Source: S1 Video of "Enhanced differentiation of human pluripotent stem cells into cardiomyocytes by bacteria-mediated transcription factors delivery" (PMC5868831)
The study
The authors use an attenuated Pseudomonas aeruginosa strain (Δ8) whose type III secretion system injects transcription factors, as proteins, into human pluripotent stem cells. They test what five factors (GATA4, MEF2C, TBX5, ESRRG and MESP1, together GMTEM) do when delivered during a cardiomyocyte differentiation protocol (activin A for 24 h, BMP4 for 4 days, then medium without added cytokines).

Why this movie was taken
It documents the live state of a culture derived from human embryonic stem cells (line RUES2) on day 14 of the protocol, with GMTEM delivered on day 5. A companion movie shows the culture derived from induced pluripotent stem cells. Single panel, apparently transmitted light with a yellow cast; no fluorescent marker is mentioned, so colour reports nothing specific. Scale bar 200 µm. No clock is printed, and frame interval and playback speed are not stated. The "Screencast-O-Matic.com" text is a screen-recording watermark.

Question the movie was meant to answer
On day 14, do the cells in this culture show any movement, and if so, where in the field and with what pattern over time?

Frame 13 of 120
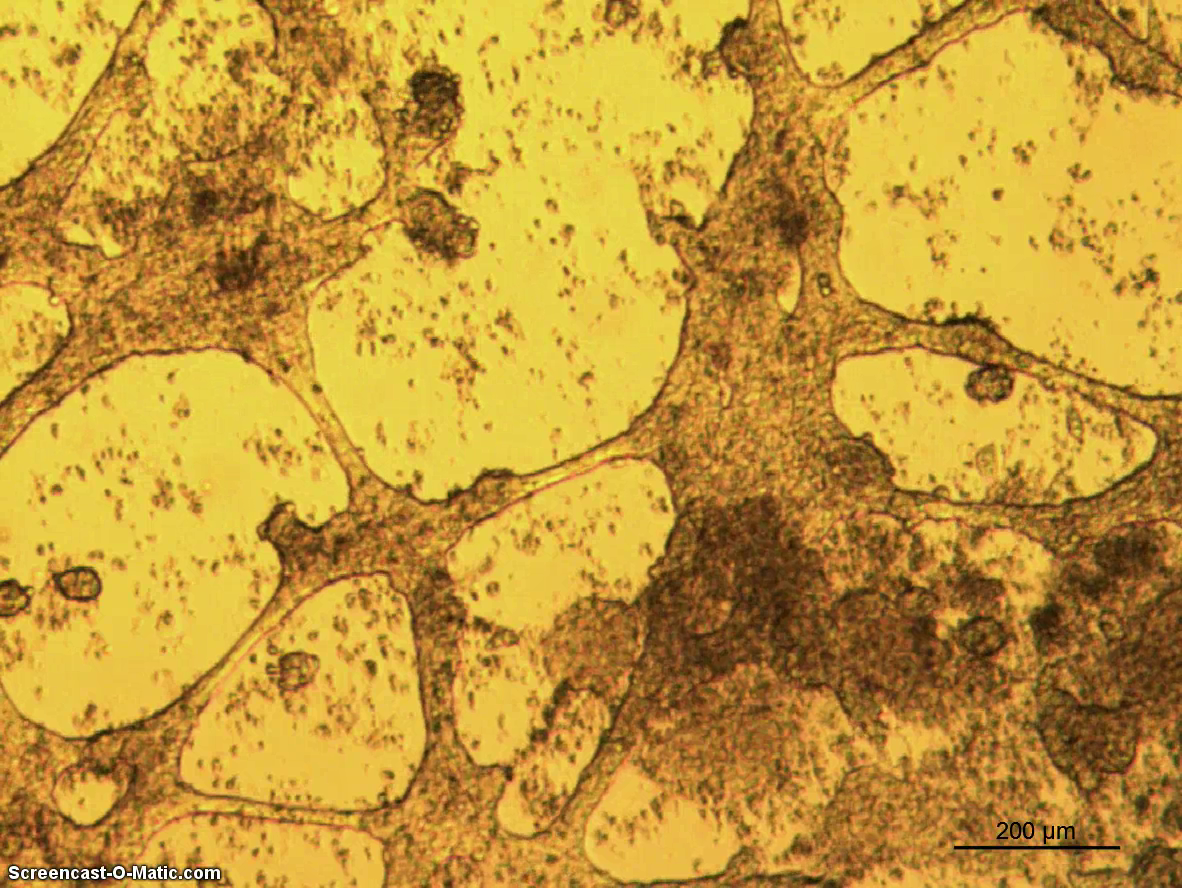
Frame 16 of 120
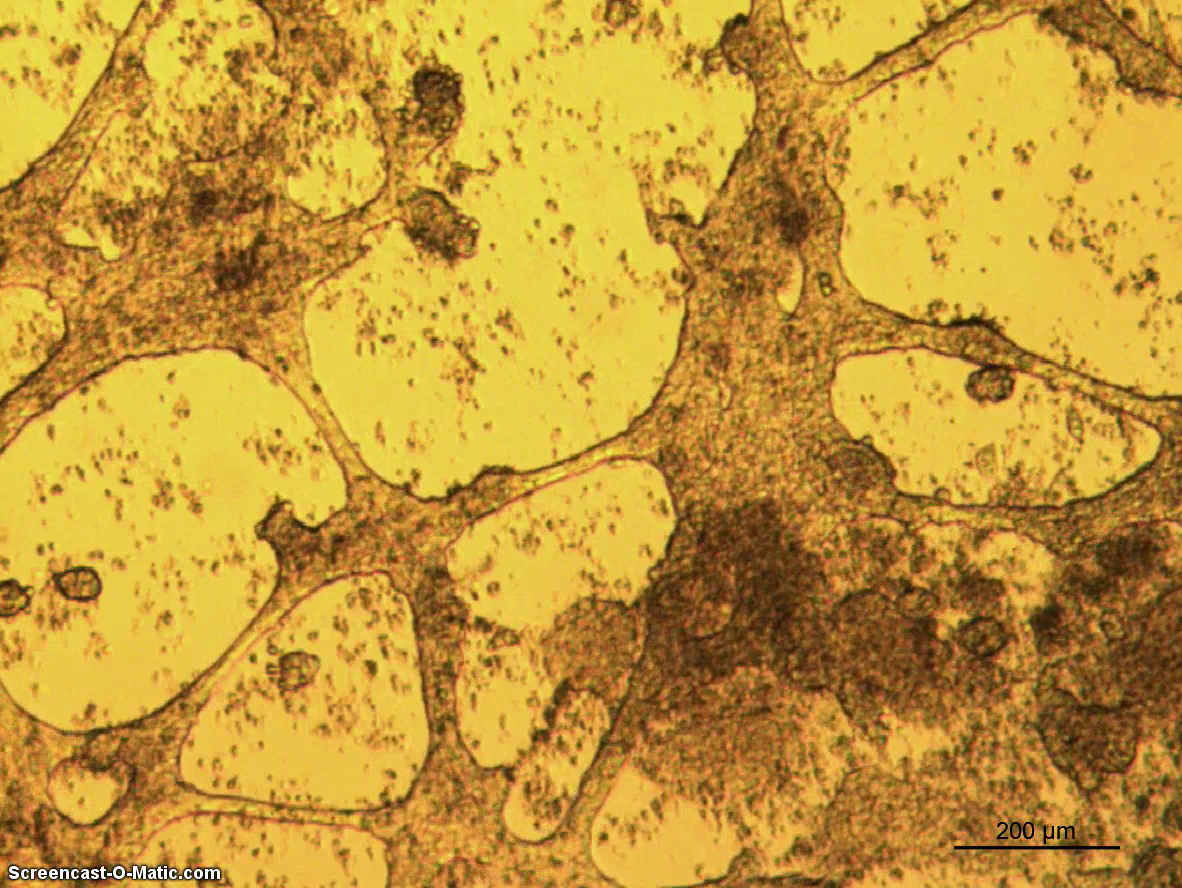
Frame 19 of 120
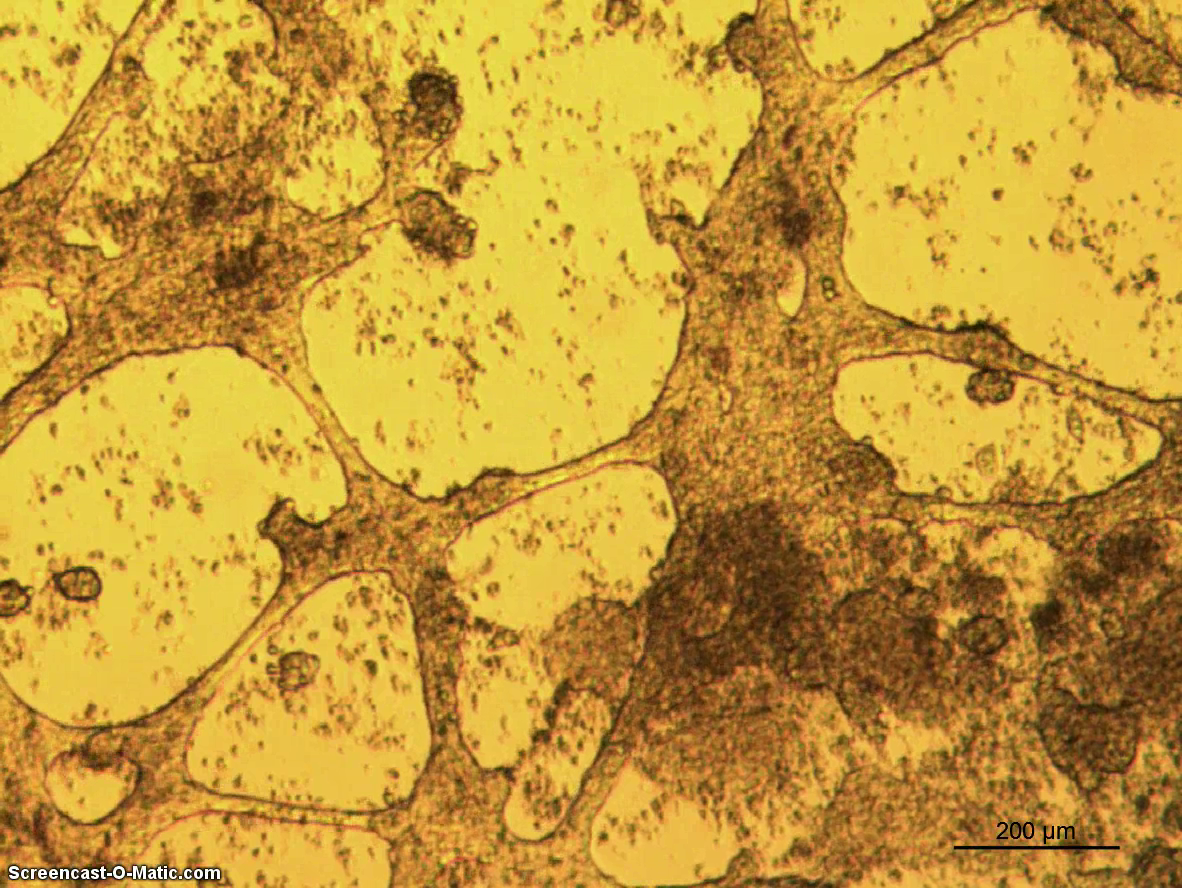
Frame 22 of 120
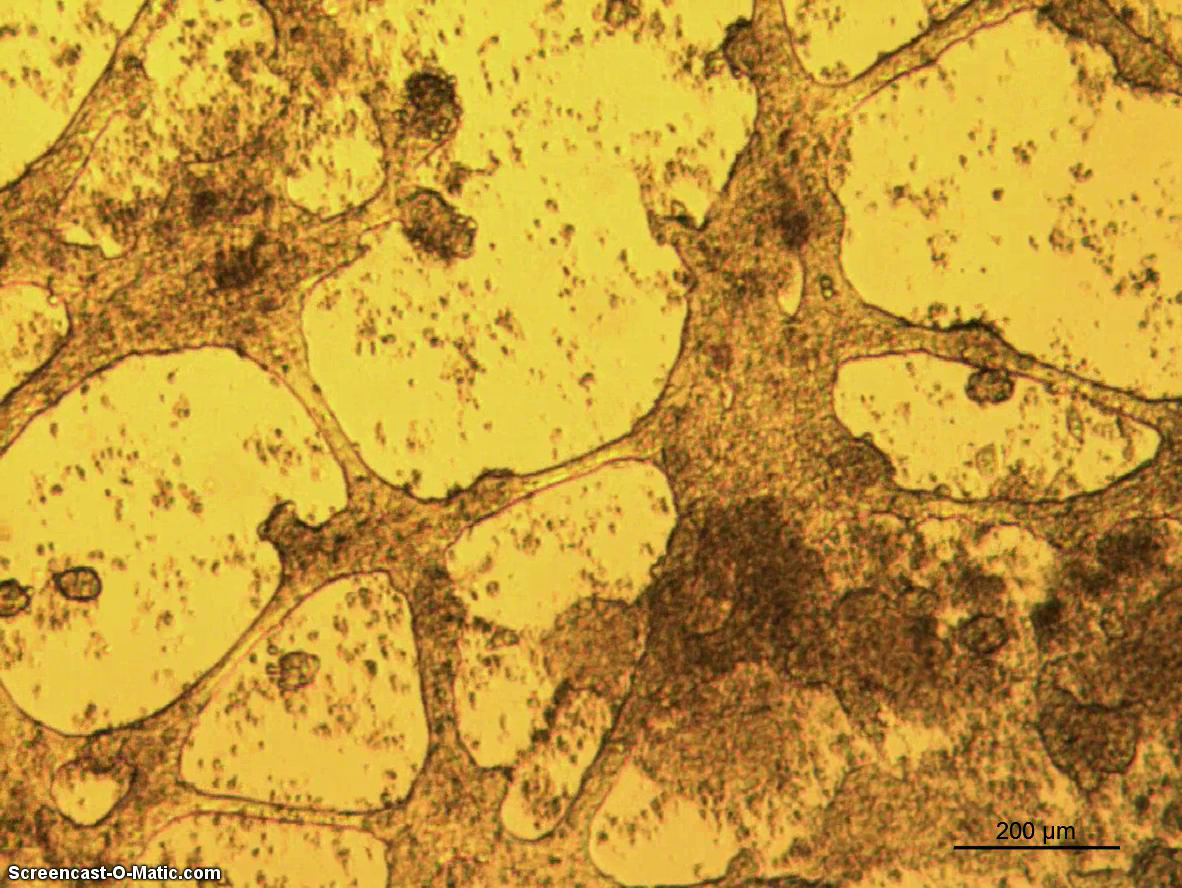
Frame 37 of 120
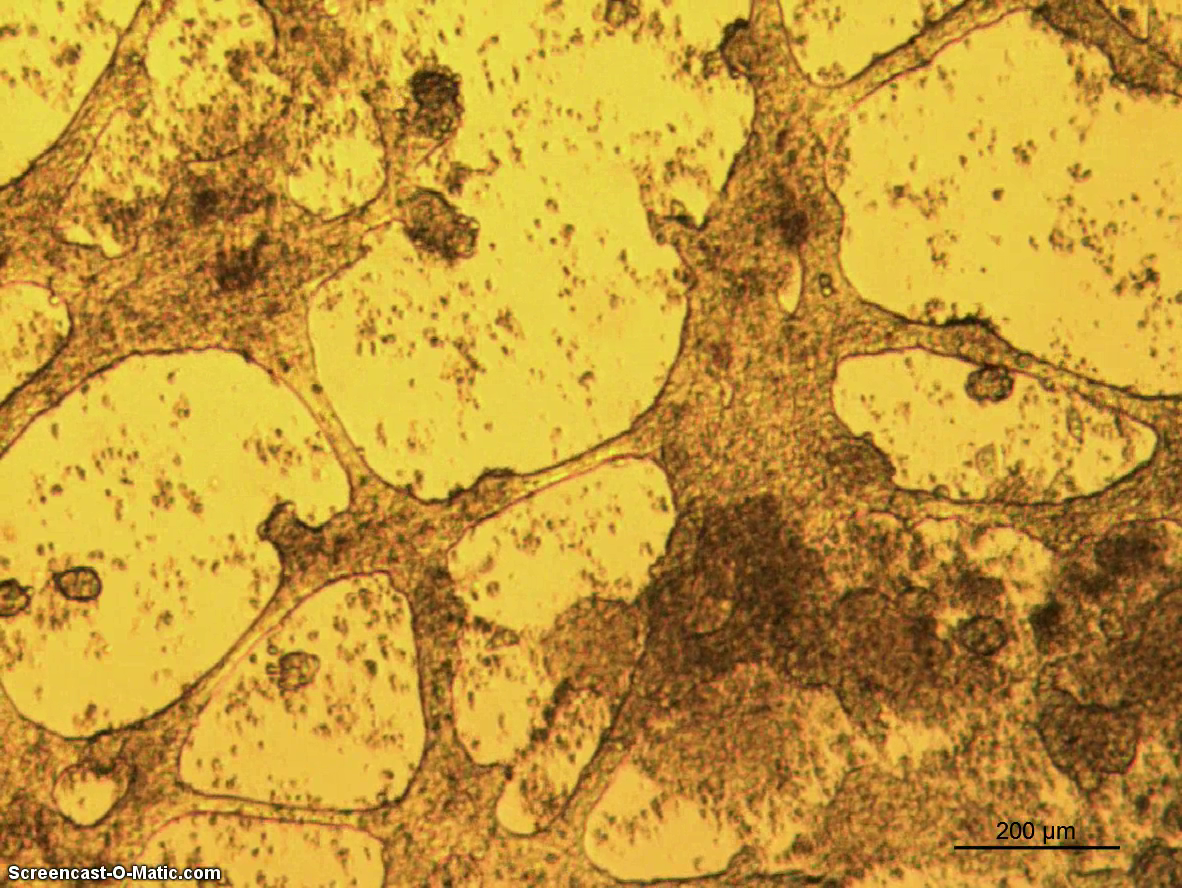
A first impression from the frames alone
Every completed beat has two phases, and an early-moving group gives way to a late-moving group. Seen: in all four completed beats the left cord first swings into the large central opening by about 5-8 µm, then moves back while the dense region, upper right junction and lower left are still being pulled to their greatest displacement (6-11 µm, near frames 17, 43, 68 and 94). In the second beat the lower end of the left cord passes its resting place, so it is being pulled and not only relaxing. Inference: either force generation is staggered, or jointly excited cells compete and the winner changes within one beat. In hPSC-cardiomyocyte sheets on rigid surfaces, several motion phases have been reported within one beat despite matching action potentials (PMC9299844). The background predicts neither the hand-over nor its repeatability. Order is secure; cause is not.

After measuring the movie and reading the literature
Each beat pulls one way, then another
In the two filmed heart-cell networks grown from human stem cells, all eight heartbeats measured pull the tissue first in one pattern and then, before it returns to rest, in a second and often opposite pattern.

The cause cannot be settled from these files: they hold no voltage, calcium or force signal and no clock, and the strain test I could repeat gave different answers in the two movies. The movement itself is secure.

On day 14 this hESC-derived culture is a net of tissue strands around cell-free openings. In 4 of 4 complete beats the top of the left cord first swings into the central opening, peaking at frames 14, 38, 64 and 89; then the dense region, upper right junction and lower left reach their greatest displacement at frames 17-19, 43, 68-69 and 94-95, by 6-12 µm. Debris in the openings hardly moves. Early fields match each other across beats (cosine 0.93-0.99), as do late fields (0.91-0.98), but early and late differ (-0.05 to -0.32). Duplicated frames blur timing but cannot make two spatial patterns.

Two details change. These are not separate groups: 170-201 of 364-393 patches moving in both phases reverse direction. And the left cord is carried past its resting position in every beat.

The hiPSC-derived movie repeats this in 4 of 4 measured beats: early and late fields each recur (0.87-0.99) and oppose each other (-0.25 to -0.54). Without an untreated movie nothing can be said about the delivered factors.

Strain divides the movies. In S1 most late-shortening patches were already shortening early (66-79 of 85-98), and total shortening does not dip at the hand-over. In S2, nearly all late-shortening patches had first been stretched (76 of 77 over four beats), though only 69 patches could be measured. Within S1, too, the left cord shortens only late, and most late-stretched patches were already stretched early. S1 onsets do not form one straight front. I still favour mechanical competition between linked regions, at about 50%, over staggered activation at about 30%.

The source paper reports only rhythmic or widespread contraction; all six figures were viewed and none plots motion. The kind of behaviour is known: sheets on rigid surfaces show multi-peaked, beat-constant, regionally different contraction despite matching action potentials, and a model in which the balance reverses within one contraction (PMC9299844). Related work suggests passive stretch of a centrally relaxing area (PMC7511828) and sarcomere competition (PMC13574337). What remains new is the directional map: repeatable reversal over hundreds of micrometres in two perforated networks. It is real, well repeated and of modest interest.

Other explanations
1. Staggered activation or slow, winding conduction: about 30%. For: S2 strain (late shortening after early stretch in all four beats); late shortening of the S1 left cord, arm and band; onset spread of 4-5 frames between 5th and 95th percentiles in S1. Against: in S1 most late-shortening patches began early, and no planar front, though a planar fit cannot exclude several sites or a winding path. No speed can be set without a clock.
2. Regional differences in twitch duration or calcium handling as a separate main cause: about 15%. Overlaps the preferred explanation; needs calcium imaging.
3. Tissue outside the field or passive recoil as main source of the late phase: about 4%. Several late vectors point off the field.
4. Frame duplication or drift: about 1%. Duplicates exist (17/18, 116-120) and limit timing, but cannot put a different spatial pattern in single frames in eight beats; debris is still.

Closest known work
Nearest: PMC9299844 (opened). hiPSC-cardiomyocyte monolayers on rigid surfaces show multi-peaked contraction that differs by region, is constant from beat to beat, and occurs with near-identical action potentials; lost on detachment or soft gel. Its model has strong cells shorten and stretch neighbours, then the balance reverse within one contraction. Same: phenomenon and candidate cause. Left as new: the vector field, showing reversal over hundreds of µm in networks with openings, in hESC and hiPSC cultures differentiated in place.
PMC7511828 (opened): hiPSC sheets; excitation moves one way, contraction starts at multiple sites, relaxation starts centrally, centre suggested to be passively stretched. No two-pattern reversal in the passages read.
PMC13574337 (opened): sarcomere tug-of-war with overextension, often at the end of contraction and largely random between beats; here the tissue-scale pattern is fixed.
PMC3984432 (search abstract only): single-cell motion tracking.

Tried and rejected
Stage drift: rejected, debris still. Duplicated frames as the source of order: rejected. Two disjoint tissue groups: rejected. My own earlier reading, that the late phase is generally continued early shortening plus yielding struts: holds in S1, fails in S2, so withdrawn as a general account. First divergence map included openings and gave false strain there; replaced by tissue-only patches. A cluster of 3 lower-left patches with up to 20% strain was not relied on, although the S1 averages include it. First S2 tracking run returned nothing, redone. Single planar wave in S1: not supported. Unequal beat lengths in S2 not pursued; frame timing unreliable.

